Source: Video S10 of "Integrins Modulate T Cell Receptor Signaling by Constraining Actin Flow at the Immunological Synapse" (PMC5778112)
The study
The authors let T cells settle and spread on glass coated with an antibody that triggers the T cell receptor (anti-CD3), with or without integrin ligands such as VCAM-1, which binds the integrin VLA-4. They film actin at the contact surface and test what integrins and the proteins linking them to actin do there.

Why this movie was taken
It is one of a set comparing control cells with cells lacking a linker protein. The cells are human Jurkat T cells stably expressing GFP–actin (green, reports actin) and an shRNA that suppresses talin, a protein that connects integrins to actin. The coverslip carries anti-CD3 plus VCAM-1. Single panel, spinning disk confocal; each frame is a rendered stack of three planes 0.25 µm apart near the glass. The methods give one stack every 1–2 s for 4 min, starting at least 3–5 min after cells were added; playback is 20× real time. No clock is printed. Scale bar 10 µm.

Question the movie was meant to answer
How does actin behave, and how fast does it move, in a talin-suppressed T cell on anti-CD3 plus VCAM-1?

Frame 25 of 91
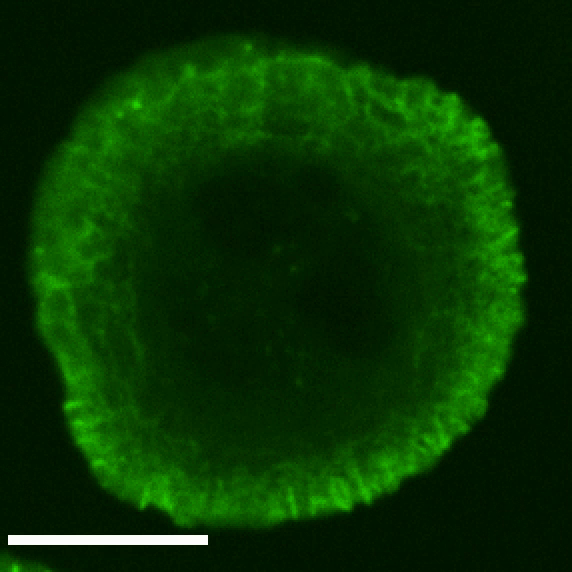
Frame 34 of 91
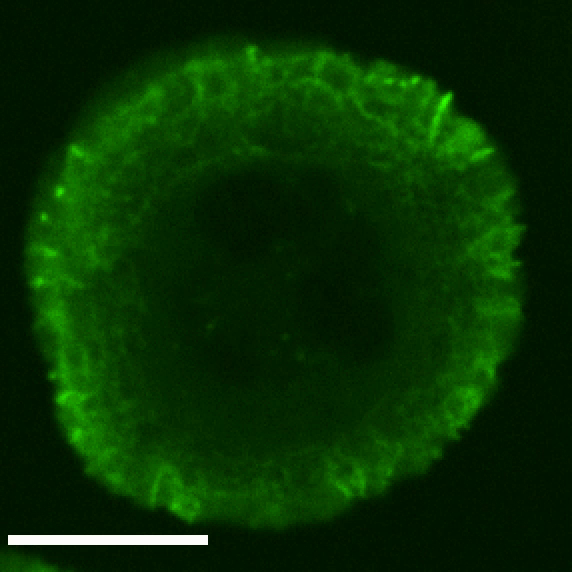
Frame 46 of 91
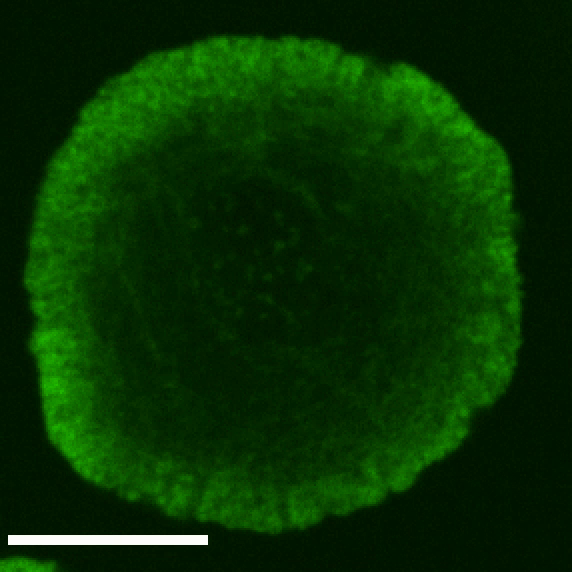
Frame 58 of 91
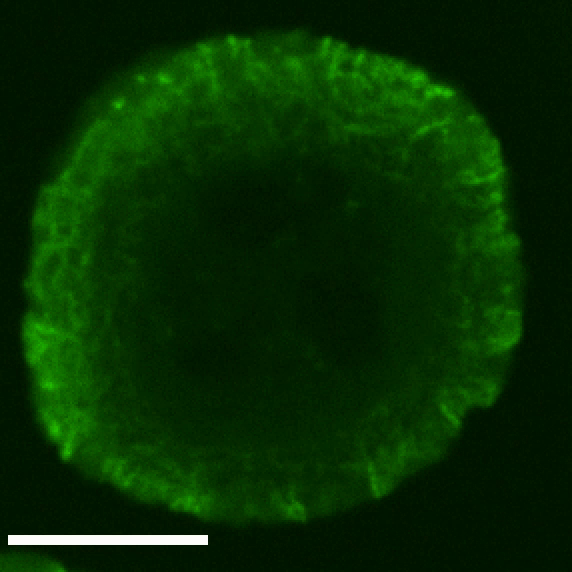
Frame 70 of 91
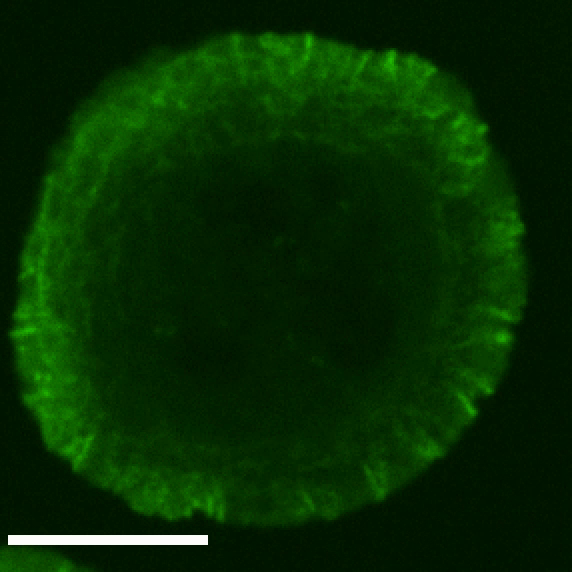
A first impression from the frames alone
The advancing rim gains ground without slowing its retrograde flow, so protrusion seems set by assembly rather than by clutch engagement. The left and lower-left margin advances about 2 µm or more from about frame 20. Earlier tracking in the notes gives inward flow there of about 0.1 µm per frame, the same as elsewhere. In a clutch model, an edge that advances by engaging adhesions should show slower flow. Here net advance (about 0.03 µm per frame) appears to be added on top of unchanged flow, so assembly at that rim would have to be roughly a third higher. That is what a talin-poor, slipping clutch should look like, and it gives a within-cell test that does not depend on the frame interval. The link to talin is inference.

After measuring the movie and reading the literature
Actin flow slows where a T-cell rim advances
In this one talin-depleted T cell the inward actin flow is on average about a tenth slower where the rim moves outward, so the claim of unchanged flow is wrong; a similar trade-off appears in two cells filmed without the integrin ligand, so it does not by itself show that integrin anchors are at work.

What cannot be tested comes first: nothing in these movies reports adhesion, membrane tension or assembly directly, and there is one cell per condition. Cause, including any role of talin, is therefore inference.

The movie shows a talin-suppressed Jurkat cell on anti-CD3 plus VCAM-1. The first reader saw the left rim advance over unchanged inward flow and read it as a slipping clutch with protrusion set by assembly.

The advance is real: about 1.6 µm at the lower left and 1.4 µm at the left, with the right nearly still and the bottom slightly withdrawn. The upper right also gains about 1.1 µm.

The flow is not unchanged. At the lower left it falls from 0.130 to 0.082 µm per frame during the advance and recovers to 0.109 when the advance ends, against a cell mean of 0.106 in the trough. Across the cell, 24 of 27 advancing windows, and 7 of 8 separate advance events, are slower than the same sector's own mean; 21 of 27 are slower than the simultaneous cell mean. Each unit of edge speed costs about 0.4 units of flow. This holds after removing whole-cell translation and after excluding the left side, and synthetic movies with no coupling return zero. The first reader's refuting condition is met.

There are exceptions. The left rim at 180° advances in three windows with flow at or above the cell mean, though it slows relative to itself when it advances fastest. The 300° sector breaks the rule twice. Retracting sectors are not clearly faster than static ones.

Half of the original idea survives: edge plus flow peaks 26% above the cell mean at 150°, so assembly probably rises too.

Slower flow need not mean a clutch. In both cells filmed without VCAM-1 the slope is at least as steep (S8 about -0.5 to -0.6, S1 -0.5 to -0.8; about -0.4 to -0.5 after dipole removal), and it is shallower in the other three VCAM-1 cells. The slope is negative in 5 of 5 other movies, but only in S8 are advancing windows clearly slower than static ones. TCR-antibody friction and residual talin remain possible.

The paper compares flow between conditions (Fig 7; Fig 8; Fig 2) and patterns (Fig 3), and I found no edge speed against flow. An inverse relation, with exceptions, is known in other cells (PMC2535565). I judge the claim refuted and the relation a new case of a known kind.

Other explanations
1) Original claim, extra assembly on unchanged flow: about 5% for the cell as a whole. FOR: assembly does rise; the 180° rim advances with flow at or above the cell mean in 3 windows, so the first reader's impression was reasonable there. AGAINST: the same sector slows relative to itself (0.131 to 0.095 as its edge goes +0.017 to +0.035), 24 of 27 windows, slope CI excludes zero.
2) Residual clutch or TCR-antibody friction engaging locally: about 18%. FOR: sign fits; talin is under 10% of control, not zero. AGAINST: two cells with no VCAM-1 show slopes at least as steep. TCR-antibody friction is present in every movie and cannot be excluded.
3) Constant assembly, pure trade-off (slope -1): about 5%. AGAINST: CI excludes -1, and the method recovers -0.95 when -1 is imposed. Edge noise could still flatten the slope somewhat.
4) Artefact (drift, focus, windowing): about 7%. FOR: focus shifts several times; ribs and depth changes are not in the synthetic model. AGAINST: checks.
Remainder: something else, such as myosin pull varying by sector.

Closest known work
Nearest opened: PMC2535565 (passages). Its introduction says an inverse correlation between cell advance and retrograde flow was shown in some cases but not in others; its data show flow slowing at nascent adhesions. Same: edge-flow trade-off. Differs: adherent cells, adhesion-based cause. LEFT AS NEW: the trade-off inside single spreading Jurkat cells, including one talin-suppressed and two with no integrin ligand.
PMC6156151 (passages): same group, clutched integrins slow synaptic flow; no edge speed. PMC3410878 (passages): ROS raises protrusion persistence and flow together in PtK1 cells, a case with the opposite relation. PMC5778112 is the source. PMC8553091, PMC6428246 and PMC4956410 were seen only as abstracts.

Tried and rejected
Absolute edge thresholds of 45 and 65 fail when the rim dims late; threshold 30 and a relative threshold were used. Translation, lab-fixed windows, three depth bands and left-side exclusion did not remove the effect. Lag: strongest at zero, weaker with flow one window later. Slope is -0.48 for positive and -0.30 for negative edge residuals. S9 is weakest: -0.08 to -0.18, and one p value is 0.296 without dipole removal and another 0.149 with it; without the jump filter -0.17 (-0.23 to -0.12). In S2, S11, S9 and S1 advancing windows are not clearly slower than static ones, even though slopes are negative. One combined control script returned no output and was split into two. Conversion to nm/s not attempted: frame interval unknown.

